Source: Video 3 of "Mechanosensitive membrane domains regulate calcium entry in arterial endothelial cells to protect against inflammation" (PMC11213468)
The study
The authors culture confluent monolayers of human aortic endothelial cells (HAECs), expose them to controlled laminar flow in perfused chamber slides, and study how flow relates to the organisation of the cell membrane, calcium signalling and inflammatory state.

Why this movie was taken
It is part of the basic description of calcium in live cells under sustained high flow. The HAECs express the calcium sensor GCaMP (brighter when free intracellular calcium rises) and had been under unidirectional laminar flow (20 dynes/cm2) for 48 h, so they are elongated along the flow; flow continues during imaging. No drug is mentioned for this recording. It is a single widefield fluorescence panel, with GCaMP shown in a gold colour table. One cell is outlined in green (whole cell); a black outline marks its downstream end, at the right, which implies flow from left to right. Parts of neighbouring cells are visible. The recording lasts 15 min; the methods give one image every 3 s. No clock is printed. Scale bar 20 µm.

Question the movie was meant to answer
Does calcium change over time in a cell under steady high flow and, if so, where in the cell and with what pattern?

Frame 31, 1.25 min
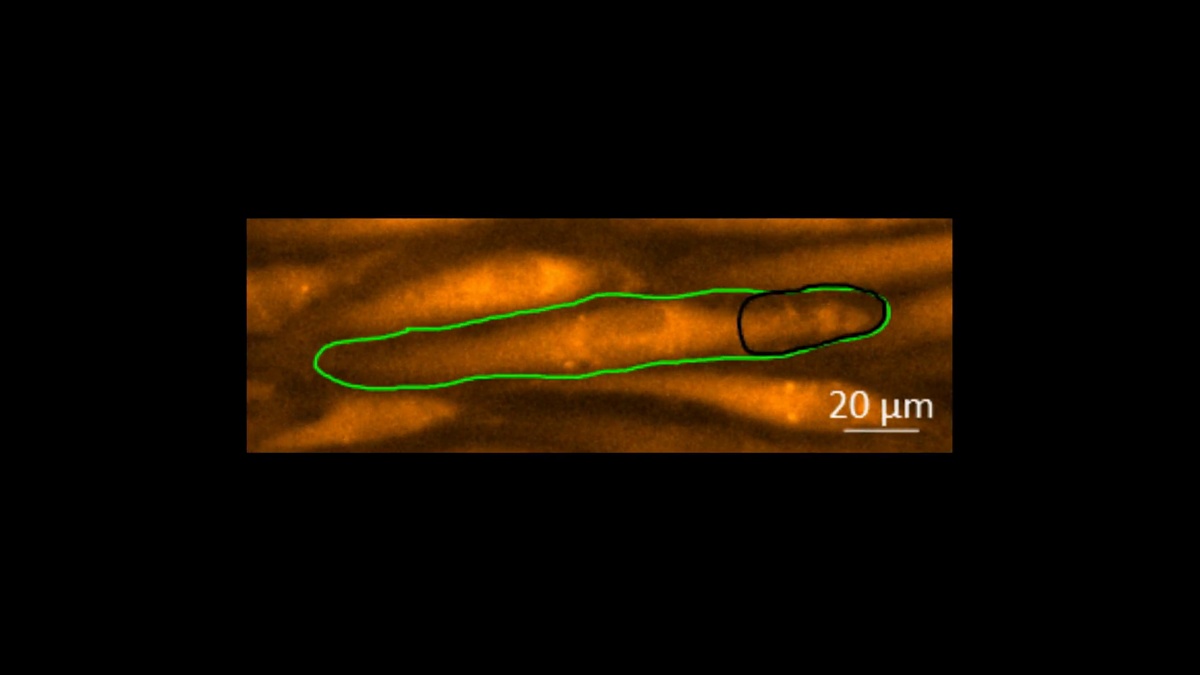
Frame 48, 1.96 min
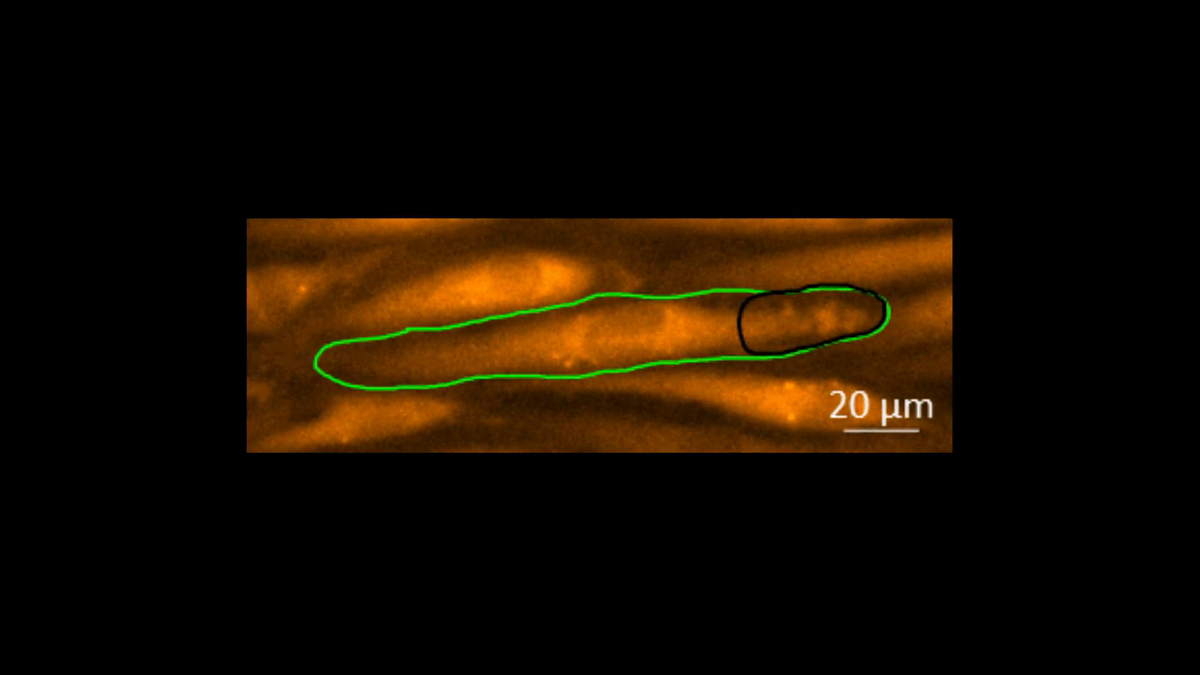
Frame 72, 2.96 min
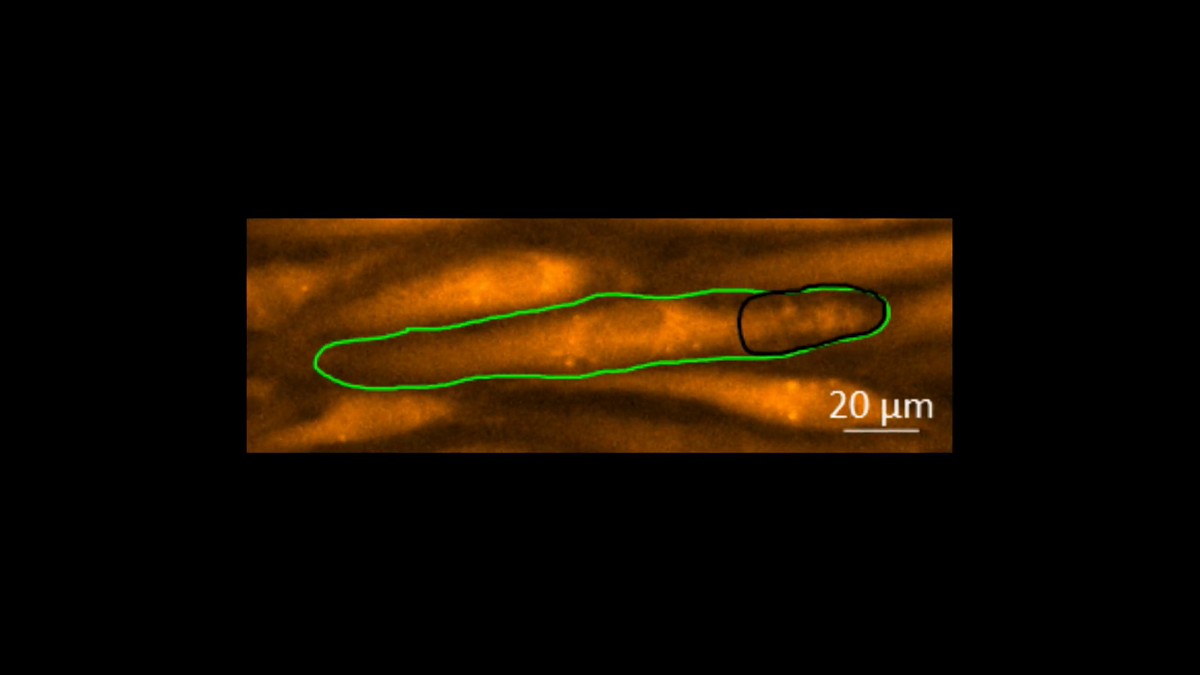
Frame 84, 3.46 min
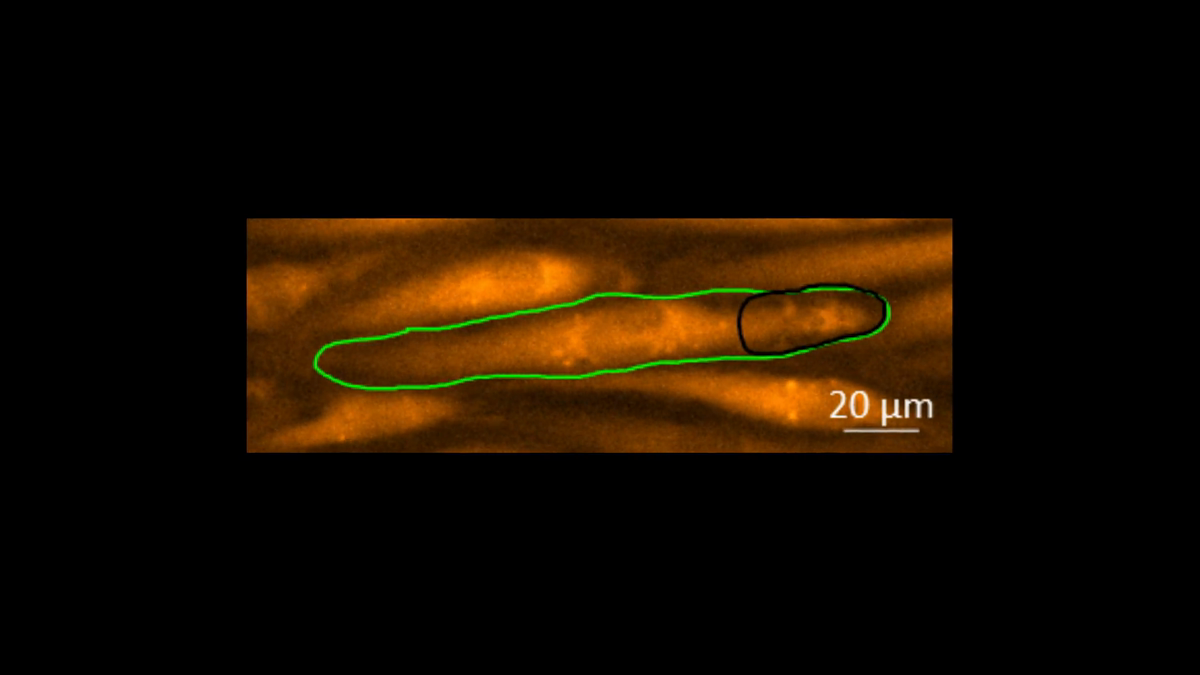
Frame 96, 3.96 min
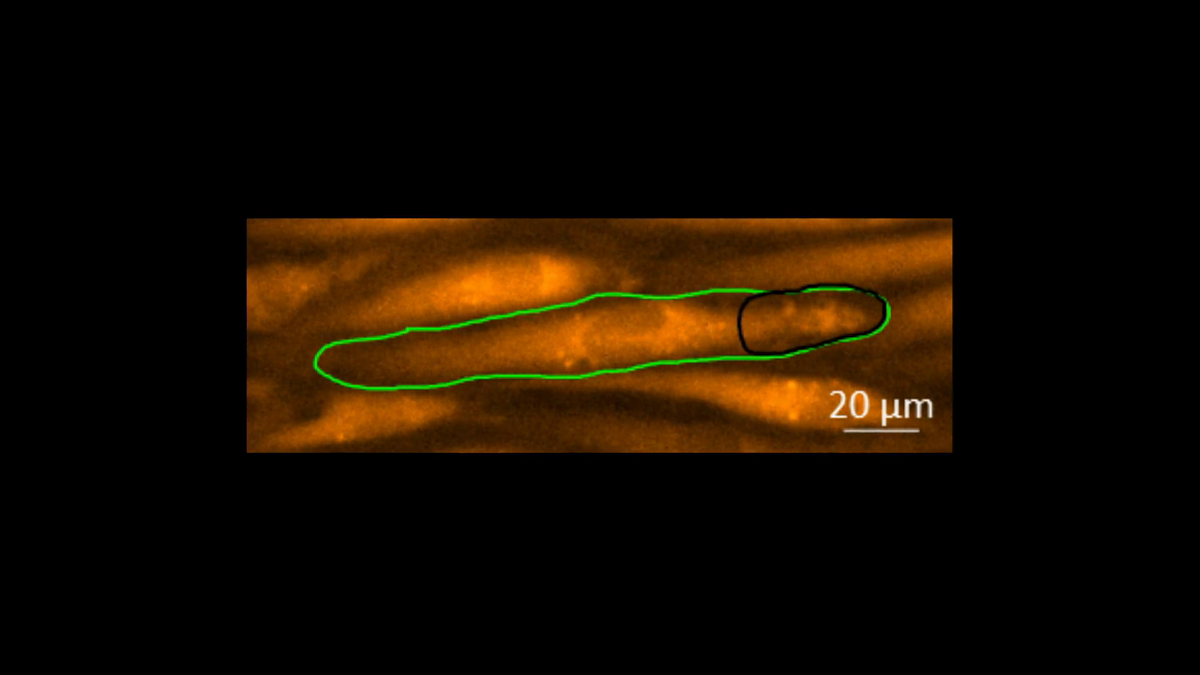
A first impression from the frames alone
The largest bursts may recur every 4 min, nested over a faster rhythm of about 1 min. From the notes' timings, large bursts fall at 1.00, 5.00, 9.00 and 13.00 min, each 4 min apart to within the 15 s sampling. Smaller rises fall between them: a decline at 2.25 and 3.25, weak rises at 6.75 and 7.75, and moderate to strong bursts at 10.00, 11.00 and 12.00. The notes describe only a late one-minute rhythm. A slow process such as local ER load, IP3 supply or metabolic state could set how large each response becomes, while receptor recovery sets when it can occur. The choice of peaks is post hoc, there are only four, and the strong 12.00 min burst does not fit neatly.

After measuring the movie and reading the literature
Four-minute calcium rhythm seen in one cell only
In one blood-vessel cell the four brightest calcium flashes in a published movie are exactly four minutes apart, but there are only four, the movie keeps one picture every 15 seconds, and none of 76 comparable traces from other sites shows the same strength of rhythm.

The decisive test, this cell's raw 3 s trace over an hour, is not available, so what follows is limited to one cell and four large events.

What is seen: the downstream tip flashes, and its four largest flashes fall at 1.00, 5.00, 9.00 and 13.00 min. The rest of the cell stays flat in those images. The second half of the claim fails: a one-minute rhythm is present only from 9 to 13 min, so the large bursts are not nested over a faster rhythm for the whole recording.

How strong is the spacing? Stronger than I first allowed. The 4 min autocorrelation is 0.76, shuffles give p = 0.012, 0.0018 and 0 of 5,000, and simulated irregular spikes thinned to 15 s reach that value at any lag in only 0.28% of runs. These count against my reading. So does the failure of thinning alone to produce the very small rises. But the pattern was chosen first and tested second, from three intervals, and strong bursts at 10, 11 and 12 min stand outside it.

Does it repeat? No. In Video 1, same condition, 0 of 73 multi-event 15 min windows match at any lag, and 0 of 3 other sites in Video 2 do. The measure would have worked: it recovers a planted 4 min burst in 92-100% of simulated traces with up to 10 s jitter. Video 2's outlined cell is the same recording. The static movie offers only an isolated rise.

The paper's own finer plot of this cell, Fig 2B, shows ten large transients about 80 s apart with CV 0.27 and nothing at 4 min. It would refute the claim outright, except that it does not fit the movie: its labelled 404 s peak meets only a weak rise, and no constant step and start aligned the two beyond chance. The time base, or the identity of the recording, is uncertain for one of them. Figs 3C, 5A/B and 6D also show unequal, irregular spikes by eye; Supplemental Figs 3 and 4 hold no timing.

What is untested: any cause. ER load, IP3 and metabolism were not measured. The paper shows only that activity stops after EGTA or TRPV4 block. A model with store Ca2+ as a slow variable already exists for HEK cells (PMC10754692), so the mechanism proposed would be a familiar kind.

I judge coincidence among irregular, coarsely sampled transients most likely (65%), an export or time-base problem next (17%), and a real 4 min cycle in this one cell about 15%.

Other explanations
1. Real 4 min amplitude cycle in this one cell, about 15%. For: 0.76-0.83 autocorrelation and small p values. Against: three intervals, the +78 burst at 12.00 min and others at 10 and 11 off the series, no match in 76 other traces, none in Fig 2B. Cause (ER load, IP3, metabolism) is wholly untested by these data.
2. Export or time-base problem, about 17%. For: the movie disagrees with the paper's own trace. The figure peaks at 404 s, the movie's 405 s image is only +18; no step and start fitted beyond shuffled nulls (best 0.86 on 20 samples, null maxima 0.77-0.93). Thinning is certain. Against: images run as smooth 6-frame holds, Video 2 matches, and the cell changes shape gradually; no rearrangement was found.
3. External timer, such as perfusion switching, about 2%. Events per image in Videos 1 and 2 show no shared 4 min lock. Video 2 has 6 events at image 36 and 6 at image 52, counted from 0 (9.00 and 13.00 min), when the outlined tip also peaks, but only 2 and 3 at images 4 and 20; this partial coincidence is noted and was not tested further.
4. Illumination, focus or drift, <1%: other regions of the field stay flat.

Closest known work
PMC10754692 (opened, passages): model of IP3-driven Ca2+ spiking fitted to HEK cells, with store Ca2+ as a slow adaptation variable (fitted mean time scale 800 s); says early intervals lengthen and spike amplitude falls, and interval variability is ordinary. Same: slow store state shaping later spikes. Differs: other cell, stimulated, no periodic amplitude cycle.
PMC10641176 (opened, passages): Jurkat T cells with more than one Ca2+ oscillator, using store-operated entry with delay and ER overfilling. Same: store state and rhythm. Differs: cell, stimulus, direct tests.
PMC11213468 (source, opened): same cell, downstream oscillations; no slow rhythm claimed.
PMC12373179, PMC7139994 (search openings only): stochastic HEK spiking; TRPV4 and carotid endothelial Ca2+ events.
Left as new: only an unreplicated 4 min spacing of four peaks in one cell.

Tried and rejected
Undersampling as the full explanation: it blurs heights but does not readily make even spacing (1.25% of runs; 0.28% for autocorrelation), so I no longer class the finding as a plain artefact. Video 2 as a replicate (same images). Free alignment to Fig 2B (no better than shuffled). A fixed Video 10 tip box missed the active area; the located site shows spikes but at 30 s per image and not the authors' region. Video 11 static check: one isolated one-image rise of 39 units at one site, no repeats there, too short to test a 4 min cycle. In a check the Video 2 set had 5 sites counting end images; a check drops end images and has 4, one of them the outlined cell.

